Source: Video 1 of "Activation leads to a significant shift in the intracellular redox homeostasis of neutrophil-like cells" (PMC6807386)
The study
The authors made a human myeloid leukaemia line, PLB-985, that stably expresses the redox sensor roGFP2 in the cytoplasm, differentiated it into neutrophil-like cells, and measured the sensor during stimulation with PMA or bacteria.

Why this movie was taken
To follow the sensor by live confocal microscopy in cells mixed with antibody-opsonized, mCherry-expressing E. coli (about 100 bacteria per cell). No inhibitor is mentioned for this movie. roGFP2 is excited at 405 and 488 nm; a higher 405/488 ratio means a more oxidized sensor. In ratiometric images the normalized ratio is colour-coded from blue (0.1) to red (1.0). Pink-red objects outside this scale are probably mCherry bacteria, but this is not labelled. An opening card, "Cells in focus", shows a green overview with eight numbered, outlined cells, a white box (probably the enlarged region) and a ratio-time plot. The closing card places the 0 and 116 min ratiometric images side by side. The layout in between was not checked. Printed time 0-116 min; scale bar 10 µm.

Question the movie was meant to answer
Does the roGFP2 ratio in the cells' cytoplasm change during co-incubation with E. coli, and if so, when and in which cells?

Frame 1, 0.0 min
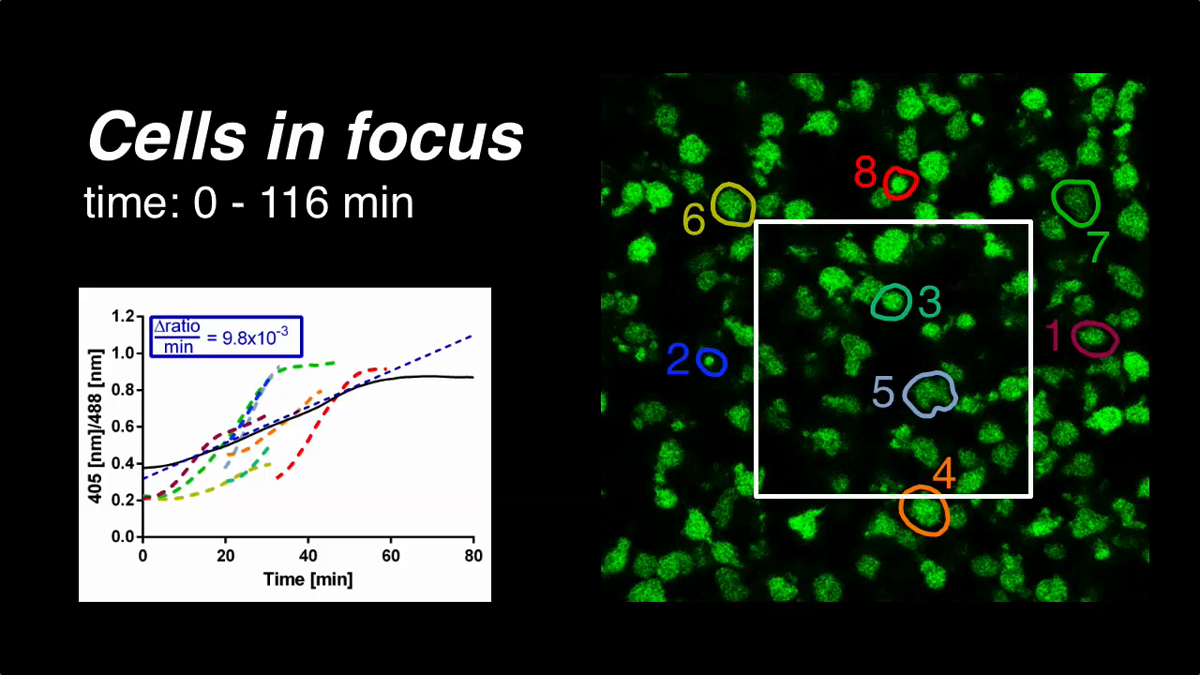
These are neutrophil-like PLB-985 cells, carrying roGFP2 in a cytoplasm that glutathione, glutaredoxin and NADPH normally keep reduced. In neutrophils, antibody-coated bacteria engage Fcγ receptors, driving phagocytosis and assembly of the NADPH oxidase NOX2. NOX2 passes electrons from cytosolic NADPH to oxygen, making superoxide in the phagosome; this yields H2O2 and, through myeloperoxidase, HOCl. The experiment asks whether oxidants made to kill E. coli also oxidize the host cytoplasm. roGFP2 could respond to escaping oxidants directly or through oxidized glutathione, so its ratio does not identify the species.

The overview shows many separate cells expressing the sensor at varying brightness, which alone says nothing about redox state. It is not the starting population: its boxed region is the field about 31 min into co-incubation, so cell shapes here are not those of resting cells. The authors' plot supplies the starting state: cells 1, 6 and 7 begin near 0.2, consistent with a largely reduced cytoplasm. It also previews the outcome. The solid curve, probably a population average, climbs from about 0.38 to a plateau near 0.87 after an hour. Single cells differ: cell 7 passes 0.9 by about 35 min, cell 8 is still near 0.3 at 33 min before rising steeply, and cell 6 reaches only 0.4 by 30 min. Staggered bacterial contact could explain this, but remains to be seen.

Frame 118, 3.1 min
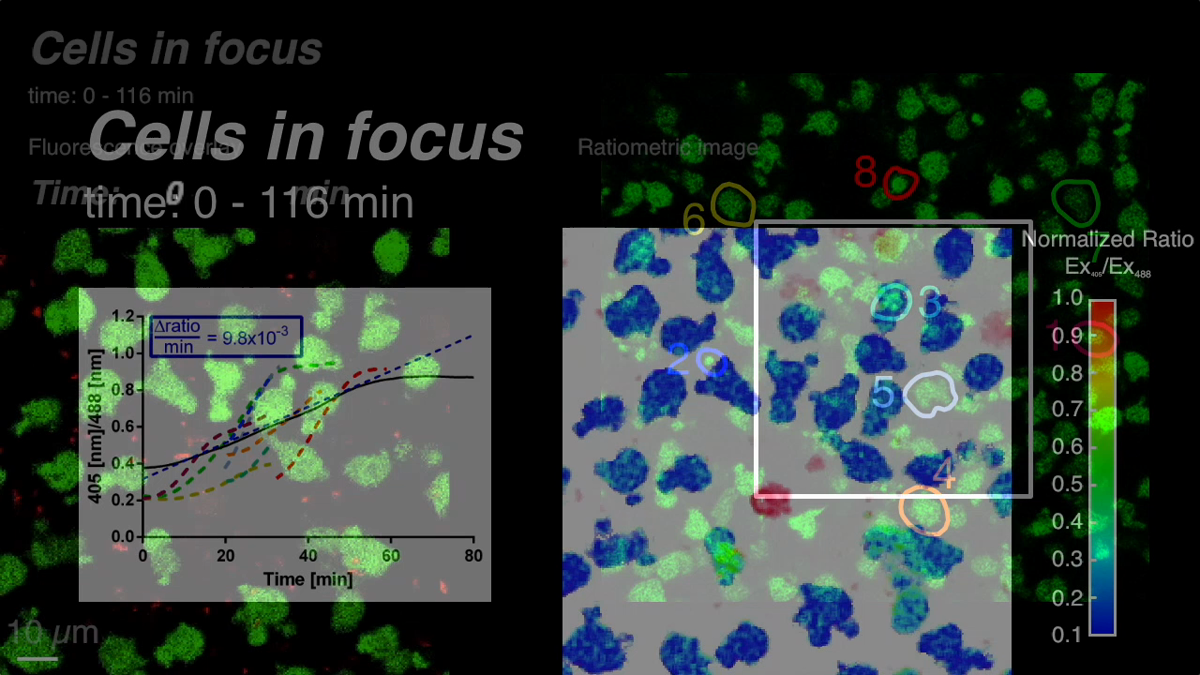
At the start of co-incubation (the printed clock still reads 0), most cells hold their cytoplasm strongly reduced. The ratio map puts nearly all of them at about 0.1-0.2, as expected while glutaredoxin and NADPH-fed glutathione reductase keep roGFP2 reduced and before any substantial oxidative burst. A few appear nearer 0.3, and one small cell has a patch around 0.5, but the title card is still fading through, so these intermediate values are tentative.

Several cells are elongated or lobed, suggesting active, motile cells. Small specks, probably mCherry E. coli, are scattered mainly between the cells. A few overlap cells, but this view cannot separate attachment from uptake.

One cell-sized, ring-like body lies beyond the top of the scale: it gives signal at 405 nm but almost no 488-excited sensor signal. Single bacteria are far brighter in mCherry yet barely register in the ratio map, so a bacterial clump is unlikely; a dead, autofluorescent or fully oxidized cell fits better. If such bodies entered the plotted average, they could help explain why it starts near 0.38, above most cells here.

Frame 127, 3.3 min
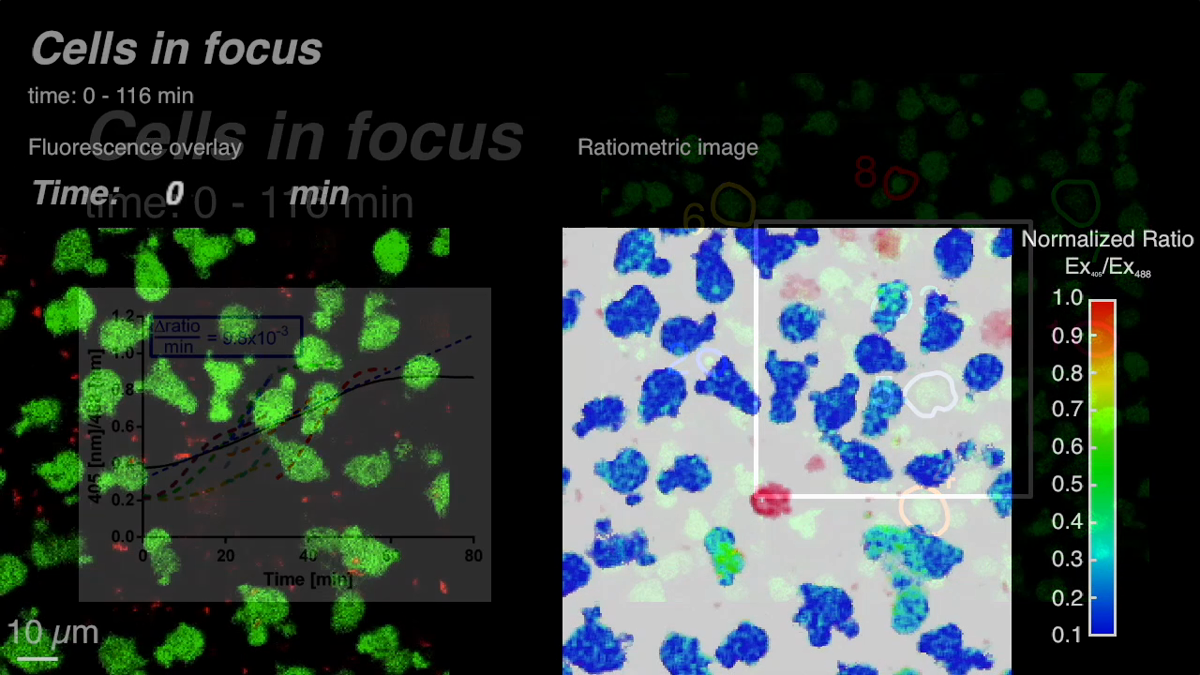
No new redox response has begun: the printed clock is still at 0, and the cells keep the same shapes and positions, so this is the same starting state seen more clearly. Most cytoplasm remains near 0.1-0.2, strongly reduced. The few intermediate cells persist as the title fades, including the small one with a patch around 0.5, so that variation was not caused by the title card.

These higher ratios lie mainly in cells or cell parts where roGFP2 is dim. Those cells may be stressed or already activated, but autofluorescence excited at 405 nm could also raise the ratio where sensor signal is weak. The same caution applies to the ring-like body beyond the top of the scale, which shows almost no sensor fluorescence and is more likely a damaged or dead cell than an early responder.

One large cell overlaps probable bacteria yet stays mostly low, so overlap alone does not yet coincide with cytoplasmic oxidation. It also shows that mCherry signal over a cell does not by itself raise the ratio reading.

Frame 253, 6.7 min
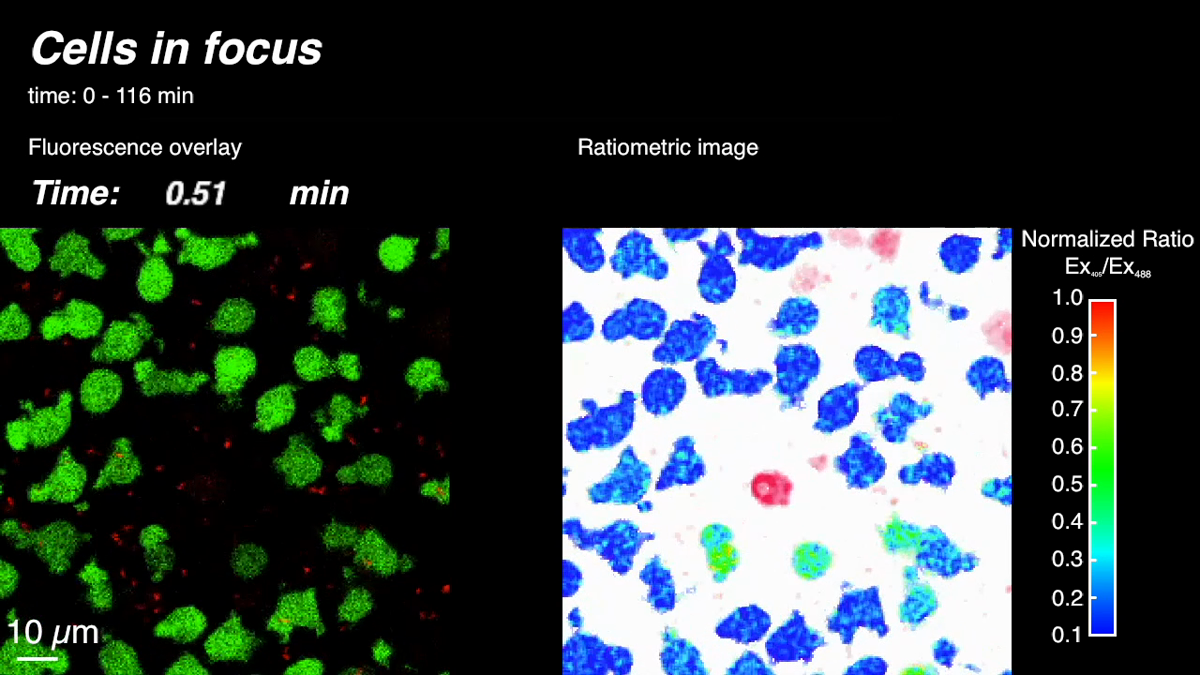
The cells are actively moving and reshaping, but their cytoplasm has not yet oxidized: only about half a minute has passed on the printed clock (0 to 0.51 min). Many extend or retract lobes and shift by a few micrometres, a pace that fits actin-driven crawling, known from neutrophils. Most stay near 0.1-0.2, so glutathione and NADPH are still holding roGFP2 reduced.

A round, dim cell at about 0.35-0.4 now occupies a previously empty gap. It probably settled or moved into the focal plane with that ratio already, since its earlier state was not seen.

The off-scale body and the small cell with the high patch drift by up to about 3 µm but keep their outlines while neighbours push out lobes. Passive drift without reshaping fits a dead cell in the first case and perhaps an unhealthy one in the second, though half a minute is short.

A few cells still overlap probable bacteria, including the large one noted before, without a clear ratio rise. Either uptake has not occurred or any burst has not yet reached the cytoplasm.

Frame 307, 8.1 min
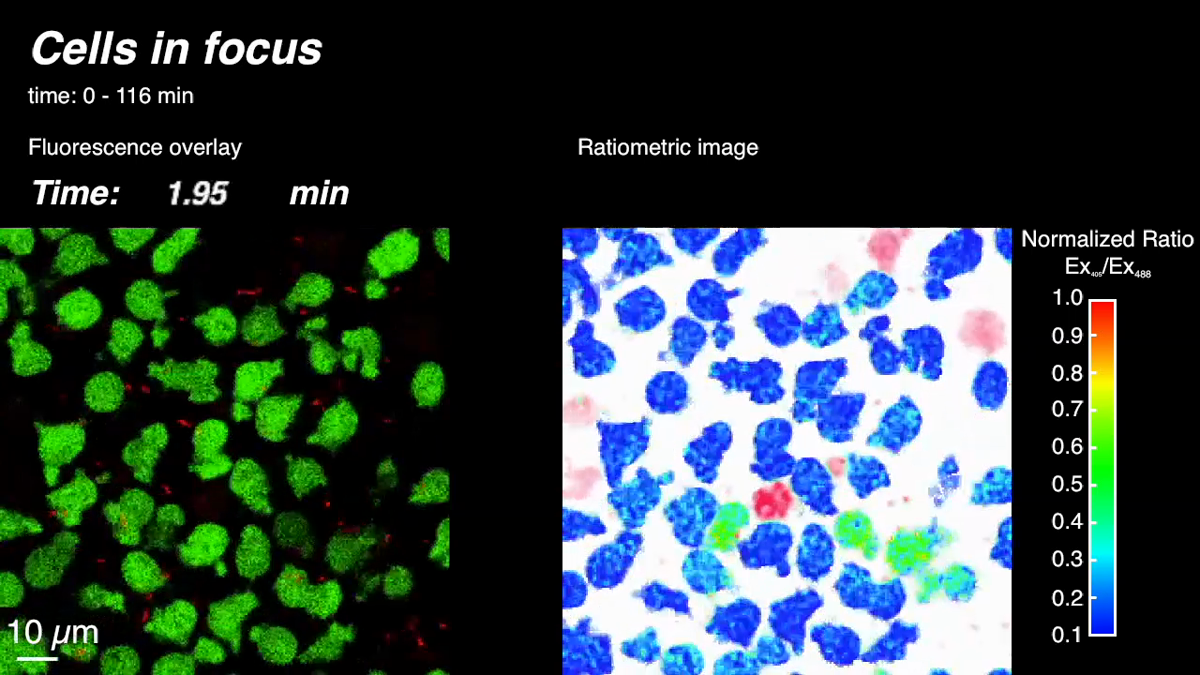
Most cells are still crawling and being brought into the focal plane with their cytoplasm reduced, about two minutes into the recording. Cells at 0.1-0.2 have filled much of the empty central area, by migration, settling or both, so the low average reflects these new arrivals too. Their constantly changing lobes fit actin-driven motility.

The exceptions are a few dim cells. The round cell that appeared earlier drifts slowly beside a newly arrived neighbour, and its ratio edges up from about 0.36 to 0.45. Next to it, a dim cell or cell pair goes from a patch of intermediate ratio to a broader area near 0.5. This could be early oxidation, but the round cell's sensor fluorescence falls over the same period, so background or focus could also raise the ratio.

One cell below the central gap now carries several probable bacteria and remains near 0.2. Contact or uptake has therefore not yet overcome cytoplasmic reduction, or NOX2 activity there is still low.

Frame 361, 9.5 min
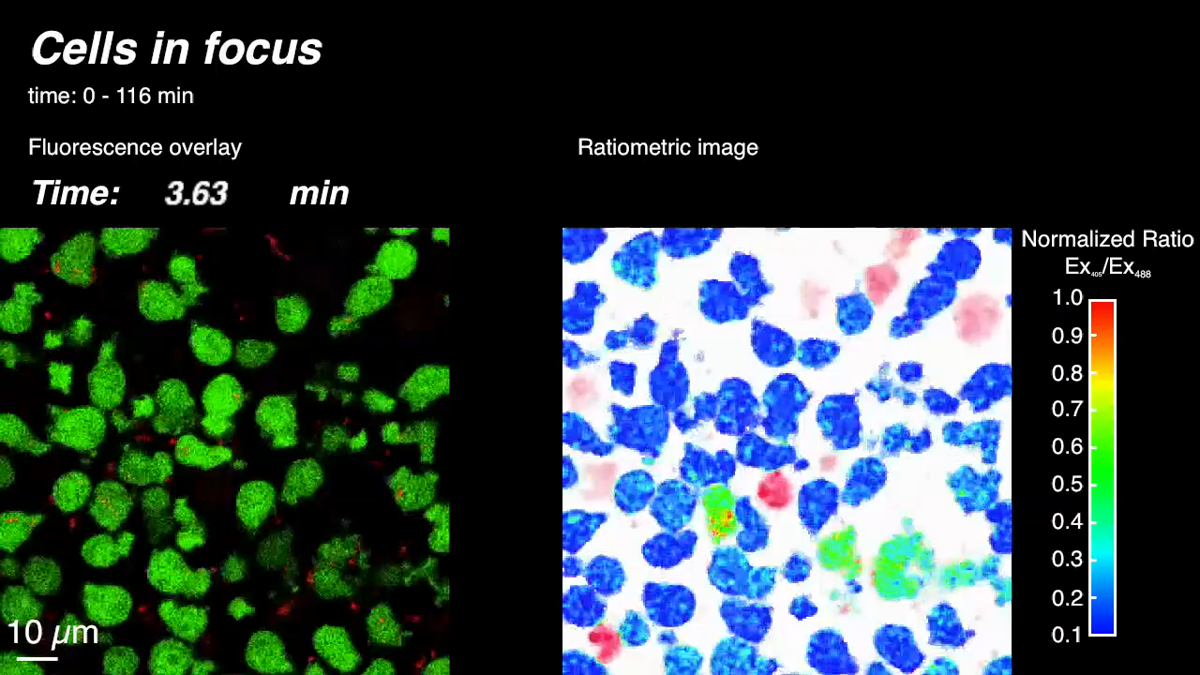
Most cells keep their cytoplasm reduced, near 0.1-0.2, as encounters with probable bacteria become more frequent. They repeatedly extend and retract lobes, and more now overlap bacterial signal, including one near the upper edge and one carrying a filament-like streak. The streaked cell still reads about 0.2. If these bacteria are bound or internalized, either NOX2 output is low so far or glutathione and NADPH are coping with it.

The small dim cell beside it becomes less uniform: its lower part reaches about 0.7-0.8 and stays raised. This could be progressive oxidation in an unhealthy cell, though autofluorescence remains possible. The dim round cell creeps from about 0.45 to 0.5 as its sensor signal dims further, so its slow rise continues but may still be background weighing more on a weak signal.

Nearby, a dim, irregular cell at about 0.4-0.5 enters focus with bacteria around or on it. It is a candidate early responder, but its ratio before contact was not seen. A second off-scale body appears abruptly near the lower edge, more likely a damaged cell drifting into focus than local oxidation.

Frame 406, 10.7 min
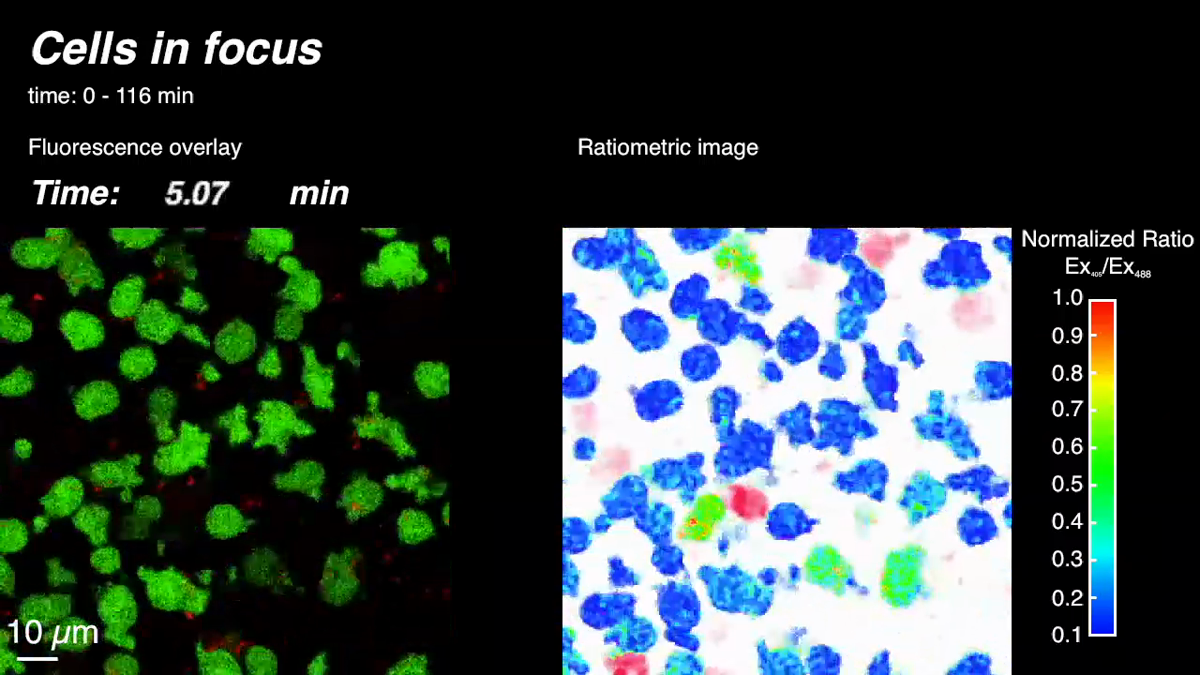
The cytoplasm stays reduced in most cells five minutes into the recording, near 0.1-0.2. They keep pushing out lobes and pointed protrusions, consistent with actin-driven motility. A cell near the upper edge carries probable bacteria throughout yet remains around 0.2-0.3, so bacterial association still does not bring immediate oxidation.

The irregular, bacteria-associated cell becomes a compact oval, its ratio now more evenly near 0.5. It may be rounding up after uptake, or a different part of it may lie in focus; a further redox rise is not clear. Another bacteria-overlapped cell, to its right, reads about 0.3, a small elevation that needs to persist to count as a response.

Near the top, a dim cell at about 0.5-0.7 appears, nearly vanishes and returns with bacterial specks. It is probably crossing the focal plane already partly oxidized, so the onset was missed.

The small mixed-ratio cell has risen to about 0.65 overall. It and the neighbouring off-scale body now shift several micrometres, so their earlier lack of activity is weaker evidence of damage; neighbours may be pushing them.

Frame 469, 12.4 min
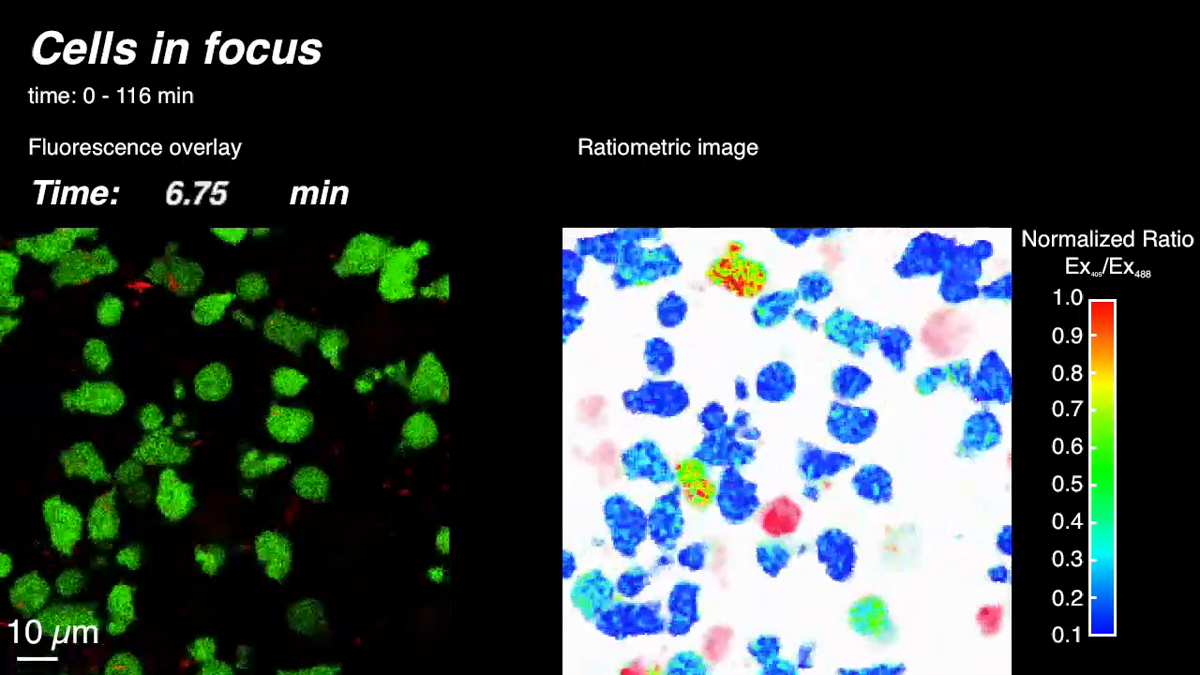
One cell near the upper edge now gives the strongest sign yet of cytoplasmic oxidation, and its rise can be followed. Its ratio is about 0.6 at 5.1 min, 0.71 at 5.6 min and 0.76 at 6 min; it fades almost out of view near 6.3 min, then returns with probable bacteria overlapping it at about 0.78, most of its area reading 0.7-0.9. The climb therefore came mainly before the focal gap, and sensor fluorescence is no weaker on return, so weak signal is an unlikely cause. NOX2-derived oxidants, or oxidized glutathione, may be overwhelming its reduction systems within a minute or two, although the onset itself was out of view.

Contact alone still does not predict this: a central cell with bacterial signal at its edge stays near 0.1-0.2. A few other cells read about 0.3, too little to call a response. The bacteria-overlapped cell near 0.3 is lost from view, so that rise cannot be tested. The oval candidate, if correctly followed, is near 0.4-0.5 with no further increase.

Many reduced cells leave the centre and lower right, probably crawling or leaving focus.

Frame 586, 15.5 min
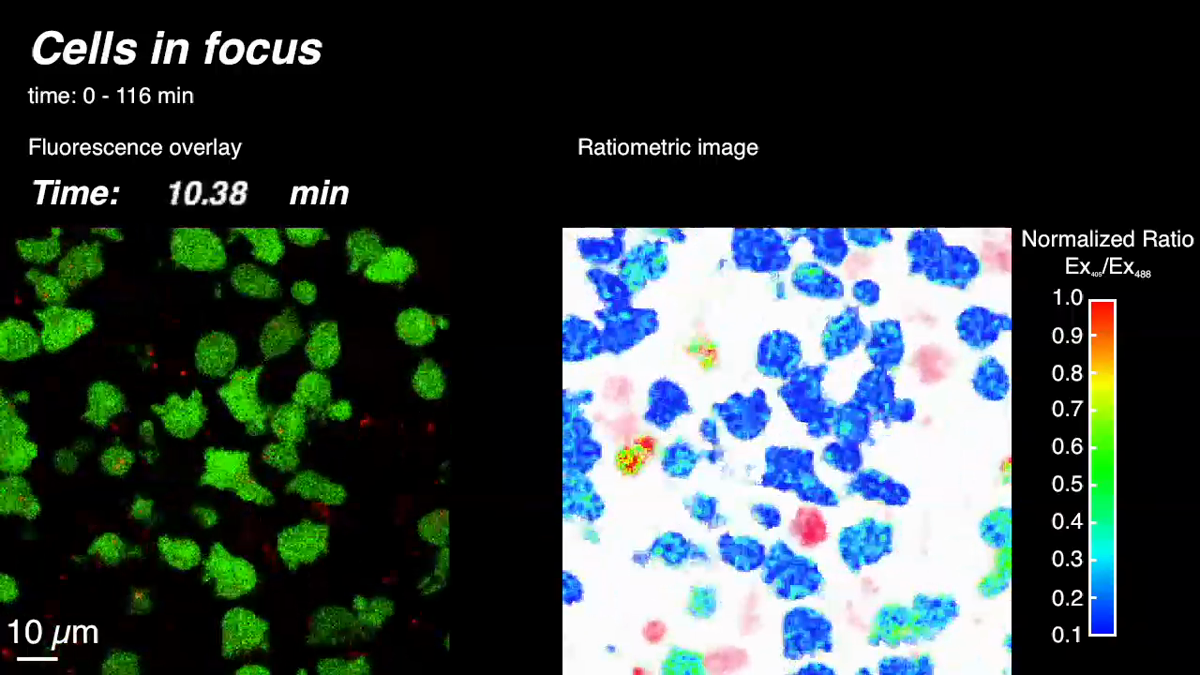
Oxidation is still confined to a few cells ten minutes in, while most hold their cytoplasm near 0.1-0.2. The bacteria-associated cell near the upper edge holds about 0.75-0.8 in successive views until about 8 min, supporting real cytoplasmic oxidation. It then moves away from the edge, stretches near 9.7 min and shrinks to a small patch, still reading about 0.7, so it is probably crossing the focal plane and its shrinking need not mean re-reduction.

The small mixed-ratio cell remains high, now about 0.75-0.8 overall, but its weak sensor signal still limits interpretation. Toward the lower right, several cells read 0.3-0.5. They may be entering an early response, although their pre-arrival ratios were not seen.

Many reduced cells carry bacterial specks, so a delay, weak NOX2 activity or effective glutathione buffering remains plausible. Those specks also leave the ratio of the cytoplasm over them unchanged, so bacterial fluorescence is not what produces the high readings.

